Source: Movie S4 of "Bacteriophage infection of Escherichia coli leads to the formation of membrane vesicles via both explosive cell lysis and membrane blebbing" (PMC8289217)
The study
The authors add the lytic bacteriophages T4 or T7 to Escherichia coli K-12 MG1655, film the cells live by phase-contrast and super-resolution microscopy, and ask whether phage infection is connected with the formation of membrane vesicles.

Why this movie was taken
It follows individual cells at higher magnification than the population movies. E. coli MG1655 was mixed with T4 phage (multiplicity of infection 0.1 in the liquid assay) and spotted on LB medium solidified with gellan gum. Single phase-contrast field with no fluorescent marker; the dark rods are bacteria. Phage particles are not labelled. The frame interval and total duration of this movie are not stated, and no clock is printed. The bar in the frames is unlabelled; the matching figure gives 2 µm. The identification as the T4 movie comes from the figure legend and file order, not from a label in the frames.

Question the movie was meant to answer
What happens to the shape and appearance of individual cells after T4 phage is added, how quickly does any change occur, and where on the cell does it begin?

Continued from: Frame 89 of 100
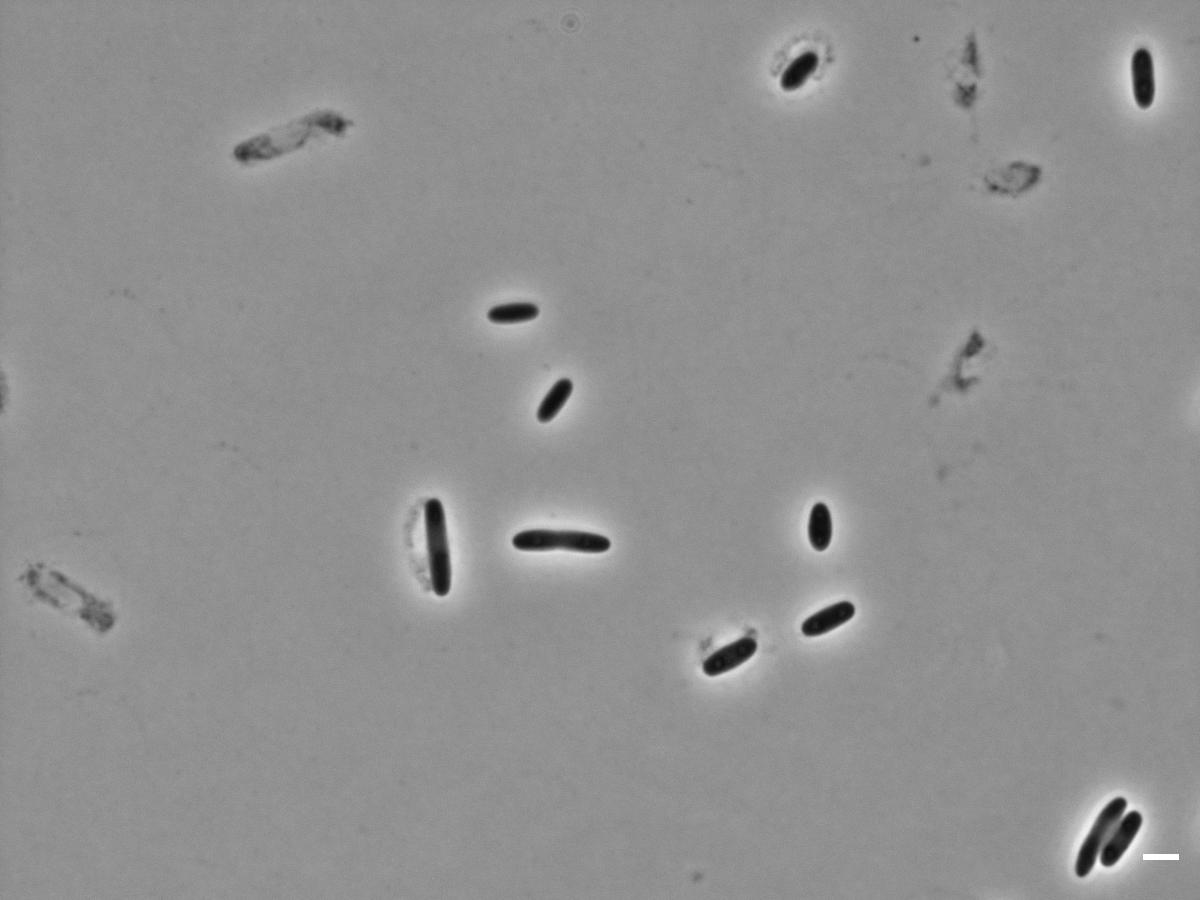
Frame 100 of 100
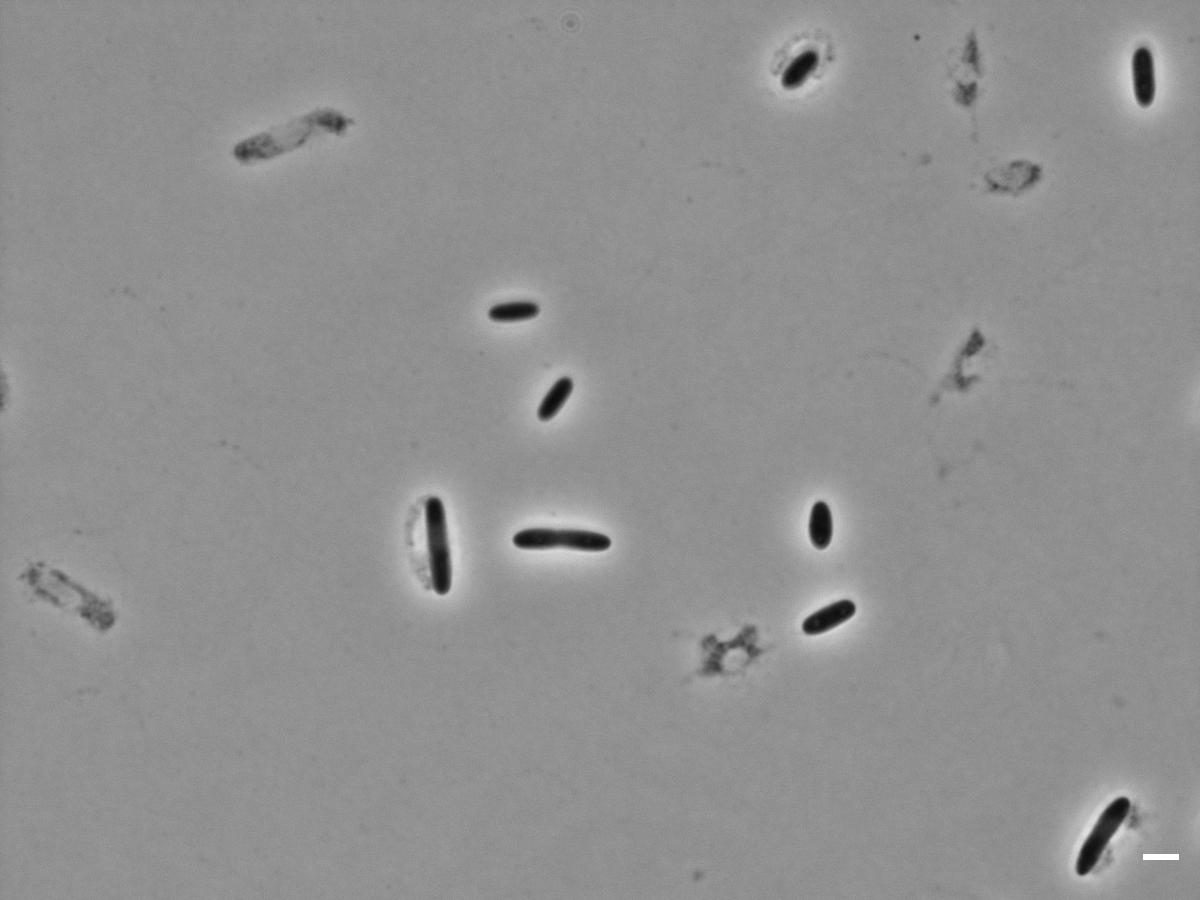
Two more cells have burst, bringing the total to about eleven of 21, and one of them swelled first. In its last intact frame the surviving sister of the tight pair was still dense but had shortened from about 3.3 to 2.9 µm and widened by about a quarter into an oval. It was a ghost one frame later. This repeats what its sister did: the wall probably yielded before the membranes broke. The shorter rod beside the long cell near the scale bar followed, at most slightly plumper beforehand. Its remnant is mainly two polar clumps.

The sister's death shows that it had only been at a later stage, probably infected at a slightly different time. Its remnant has a rounded, pale compartment about 1.2 µm across, partly ringed by dark clumps, which appeared at rupture where the cell had swollen and then stayed stable. This could be wall-less membrane that closed into a vesicle, or simply emptied space between debris, some of it from the first sister.

The remaining cells stay dense and show no clear growth. They may be uninfected, at an earlier stage, or delayed by lysis inhibition, which T4 superinfection is known to trigger [PMC11413866]. Overall, the movie shows abrupt, asynchronous envelope failure, preceded in at least two cells by brief swelling, but it resolves neither the exact breach point nor definite vesicle closure.

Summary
T4 is known to make progeny inside a sealed cell, then release them when holin opens the inner membrane, endolysin cuts peptidoglycan and spanins disrupt the outer membrane. Phages were unlabelled, so this cause is inferred. No clock is available, so times are frame numbers. Through frame 38, about 21 *E. coli* cells stayed dense and rod-shaped. The first burst at frame 39, three had lysed by frame 53, seven by 76 and eleven by 100. Each cell went from dense body to grey ghost within one frame interval, and most of the ghost's further clearing took a few more frames. At least two cells, both in the tight pair, became shorter and wider in their last intact frame (79 and 90). Turgor acting on a cut wall probably drove this. Clumps and granular, sometimes rounded or broadened remnants then persisted for tens of frames. The remaining ten or so stayed dense and barely elongated. They could be uninfected, earlier in infection, lysis-inhibited, or simply not growing. In the study's companion population movie in which no lysis is seen, presumably the phage-free one, cells grow from the first minutes, so slow adaptation to the gel is a weak explanation. My early reading of pale patches as nucleoids is weakened but not excluded: two long rods darkened in the middle when their partners burst, so halo overlap explains part of the paleness, but a paler middle remains in both at frame 100.

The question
The movie answers this partly. The change in appearance is clear: individual cells abruptly lose their dense contents and become irregular ghosts (compare frames 27, 53, 76 and 100). In two cells the rod first shortened and bulged, one mainly in one half (79), the other into an oval (90). Most others showed no clear swelling, though a phase shorter than one frame interval would be missed. Speed is known only as one frame interval for the swelling and one for the break, because the interval is not stated. The starting site is narrowed but not resolved. The first cell and both long constricted cells emptied in one half before the other (39, 62, 69), and the tilted rod opened along one flank (59). This favours a local breach that can lie on the side wall, and does not support an exclusively polar start as is usual for lambda [PMC10865782]. Granules and rounded compartments are compatible with membrane vesicles, but phase contrast does not establish closed membranes. Without a phage-free control in this movie, T4 causation also rests on context.

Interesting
1. Both tight-pair sisters swelled just before bursting, although they burst eleven frames apart. In *Pseudomonas aeruginosa*, endolysin-driven explosive lysis also passes through a rapid rod-to-round change and yields vesicles from membrane fragments [PMC4834629]. Swelling here may be a general step too brief to catch in most cells. Confidence is high for the swelling and low for its generality. Faster imaging with membrane and peptidoglycan labels, plus endolysin mutants, would test this.

2. One ghost wraps its living neighbour. From frame 52 an arc, later beaded and about 3 µm across, lies around one side and both ends of the survivor of the top pair. A wall-less envelope may have spread and fragmented around it. Confidence is moderate for spreading and low for vesicles, since the halo enhances the arc. A membrane dye and super-resolution imaging would test this.

3. Neighbours have different fates. The top survivor remains dense from frame 52 to 100 beside its burst partner, whereas the tight-pair sisters burst at frames 80 and 91. Lysis inhibition, resistance or unequal infection timing could explain this. Confidence is low with so few pairs. Labelled phage, a late-gene reporter and an *rI* mutant lacking lysis inhibition would separate these.

